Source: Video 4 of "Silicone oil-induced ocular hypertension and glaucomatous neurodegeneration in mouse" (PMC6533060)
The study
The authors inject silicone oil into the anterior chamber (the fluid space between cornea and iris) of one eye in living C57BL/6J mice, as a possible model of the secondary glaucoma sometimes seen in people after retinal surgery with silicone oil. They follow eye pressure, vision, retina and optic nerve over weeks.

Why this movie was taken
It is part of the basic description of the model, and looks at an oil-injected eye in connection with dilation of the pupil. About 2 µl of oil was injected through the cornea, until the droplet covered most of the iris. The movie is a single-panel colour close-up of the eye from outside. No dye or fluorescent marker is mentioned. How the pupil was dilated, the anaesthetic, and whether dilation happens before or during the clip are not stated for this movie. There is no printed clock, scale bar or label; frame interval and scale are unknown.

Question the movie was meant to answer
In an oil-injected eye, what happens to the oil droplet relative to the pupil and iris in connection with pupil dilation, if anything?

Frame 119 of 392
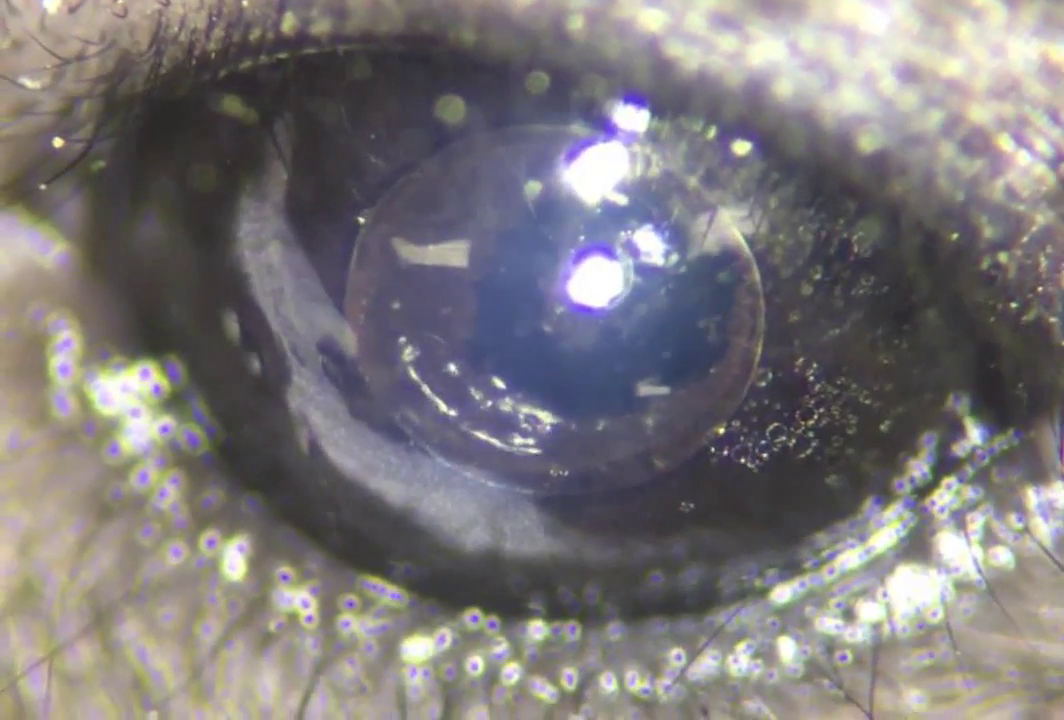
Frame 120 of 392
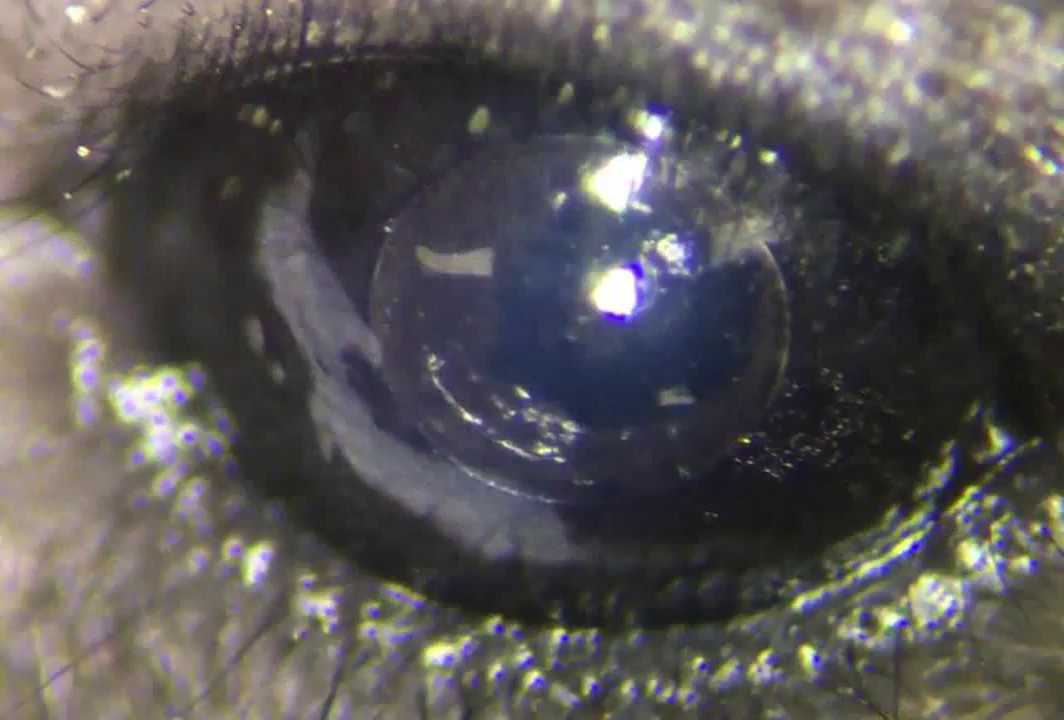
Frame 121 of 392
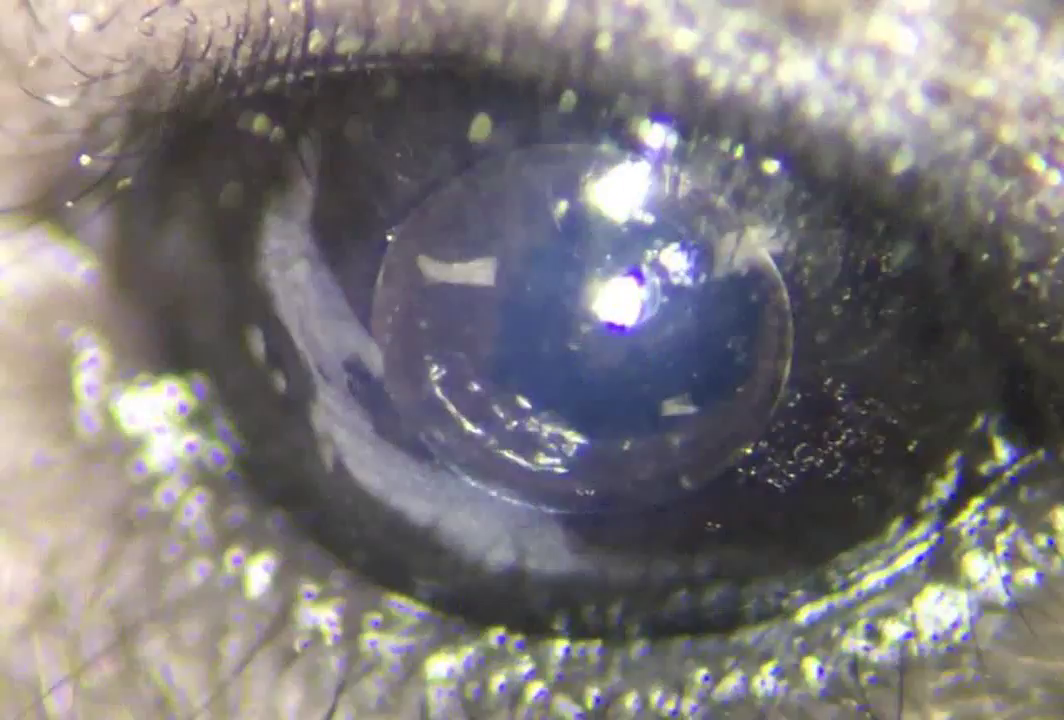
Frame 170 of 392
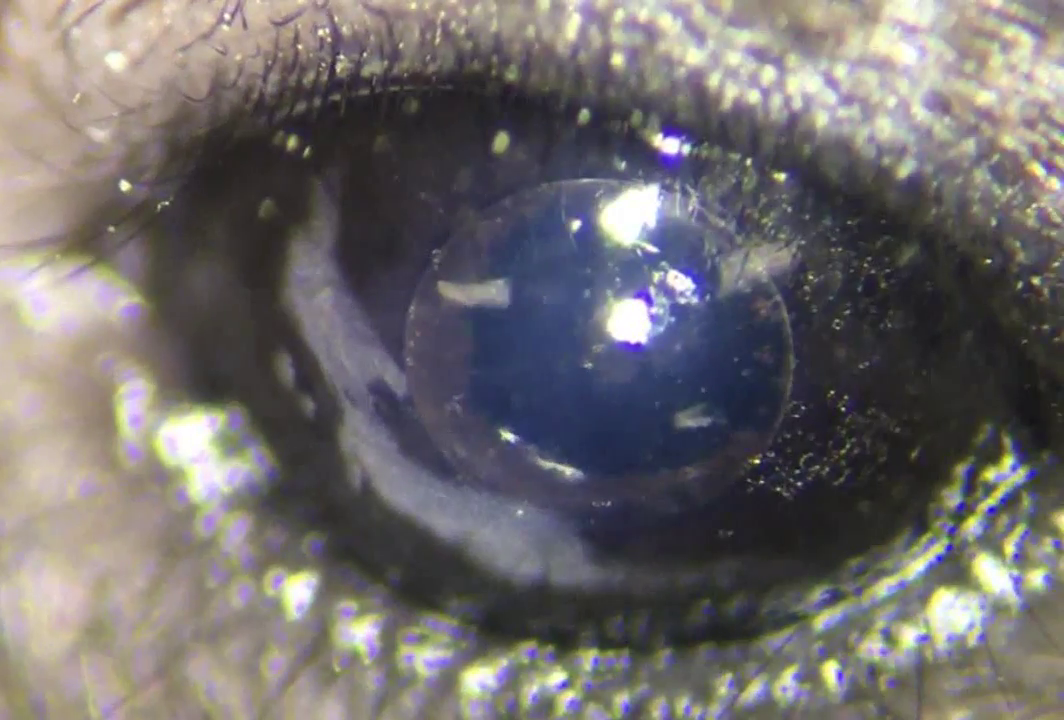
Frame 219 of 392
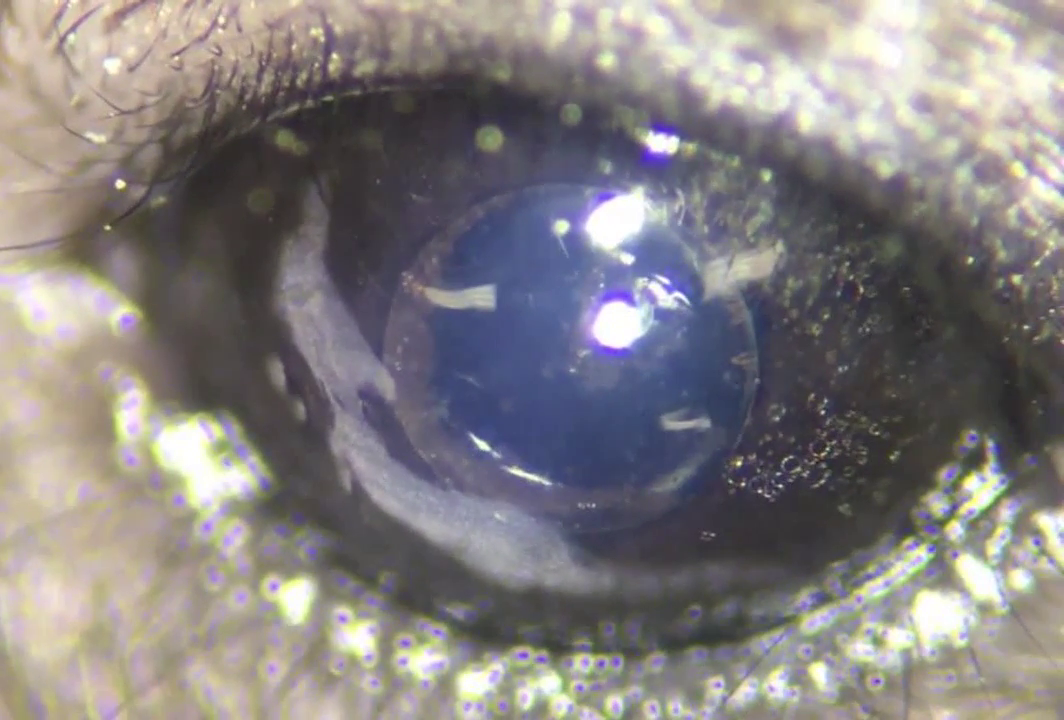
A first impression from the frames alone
The dilating pupil outgrows the oil, which fails to spread with it and leaves a lasting uncovered zone. Seen: oil overlaps iris around the visible pupil at frame 119. A sliver of pupil appears outside the rim around frames 213-224, is unmistakable by 268, and wraps much of the free side by 333-392. The droplet gets no wider. Established: aqueous must pass through the pupil, and a plug there causes pupil block. Inference: dilation beyond the droplet reconnects the two chambers, so block and pressure would depend on pupil size and could be reversed by dilation. Flow and pressure are not visible.

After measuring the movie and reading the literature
Widening pupil slips out from under oil plug
In the one mouse eye filmed, the pupil widens while the oil drop covering it slides aside without spreading, leaving part of the pupil uncovered, as the authors themselves report.

The first reader saw a widening pupil grow past an oil drop that does not spread with it, and inferred that this reconnects the two fluid chambers, so that block depends on pupil size. The sight is real in the one eye filmed (1 of 1). The inference cannot be tested in this clip, but the source paper supports it and had already stated it.

What is seen. At frame 119 the drop covers the whole pupil and a rim of iris. A thin blue crescent appears outside the drop at about frames 219-224, is plain by 268, and by 347-387 runs along the free side towards both lids. Measured from a tracked scar mark, the uncovered strip is about 10 px wide at frame 224, 55 at 268, 93 at 313 and more than 100 at the end. A small round body beside the pupil returns to within a few pixels of its place over 224-313, so a moving camera or eye does not make the strip. Lighting and eye jumps exist at 120-121, 147-173, 334 and 376-377, but the strip grows steadily between them.

Two qualifications. The drop also slides away: from 224 to 313 its rim retreats about 43 px while the pupil edge advances about 40 px. My earlier estimate, that sliding did most of the work, rested on a colour threshold that placed the pupil edge too far in, and I withdraw it. The drop does not widen; its fitted radius falls from about 210 to 184-190 px, but landmark spacing falls too, so true rounding is not shown.

What is untested here: flow, pressure, chamber depth, a possible oil film over the clear zone, and whether block returns when the pupil narrows. No other movie films dilation in an oil eye (0 of 4).

What the paper supplies. Its text says dilation beyond the droplet relieves pupil block and cites this movie for fluid entering the front chamber and pushing the drop away. Figure 1B shows a drop inside a larger pupil with the drainage angle reopened on OCT. Front-chamber pressure first rises with dilation, then falls over 30 minutes, so relief is not an immediate fall in the measured value. A 2021 paper that I opened varied dilation frequency and found pressure lowest with frequent dilation and highest with none.

What stays open is whether flow, buoyancy or lost iris contact moves the drop. The finding is correct and is the authors' own stated result, so it scores low.

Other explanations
1) Eye tilt or parallax creates the strip. For: landmark spacing changes 2-8%. Against: a round body beside the pupil is within a few pixels of its start at 224 and 313 while the strip grows by about 80 px. About 3% as main cause; it affects the exact numbers.
2) A thin oil film still seals the uncovered-looking zone. Untested in this eye; OCT of another eye with a reopened angle argues against it. About 5%.
3) The drop shifts through buoyancy, chamber deepening or loss of iris contact, not flow. Fits the images equally well; about 40% as mover of the drop. It leaves the unblocking unchanged.
4) Focus, exposure or splice artefact. Jumps exist, but growth is steady between them. Under 2%.

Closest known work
PMC6533060 (source, opened): same finding and same movie, with OCT and pressure; it lacks only frame-by-frame measurement.
PMC8079709 (opened): states that when the dilated pupil is no longer covered by the drop the chambers reconnect and pressure falls; pressure was lowest with frequent dilation and highest with none. This is the reader's inference, tested over weeks.
PMC9781764 (macaque, found in checks, not opened): same oil model in another species.
PMC12548765 (human oil pupil block, a check, not opened): clinical counterpart.
Nothing of substance is left as new.

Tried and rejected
My first draft said the drop's drift accounted for most of the early opening (49 px against 19 px). A check contradicts this: the colour threshold had placed the pupil edge too far in, and at frame 202 it was seen through refracting oil. Withdrawn. Real shrinkage of the drop: apparent 11% fall in radius, but landmarks shrink 2-8% and the step falls in a shaky stretch; not claimed. Early left pupil edges (frames 23, 79, 135, 179) were discarded because the threshold caught the bluish scar. Automatic tracking of a bead failed and was dropped. Hand rim fits have residuals of 0.6-8 px.

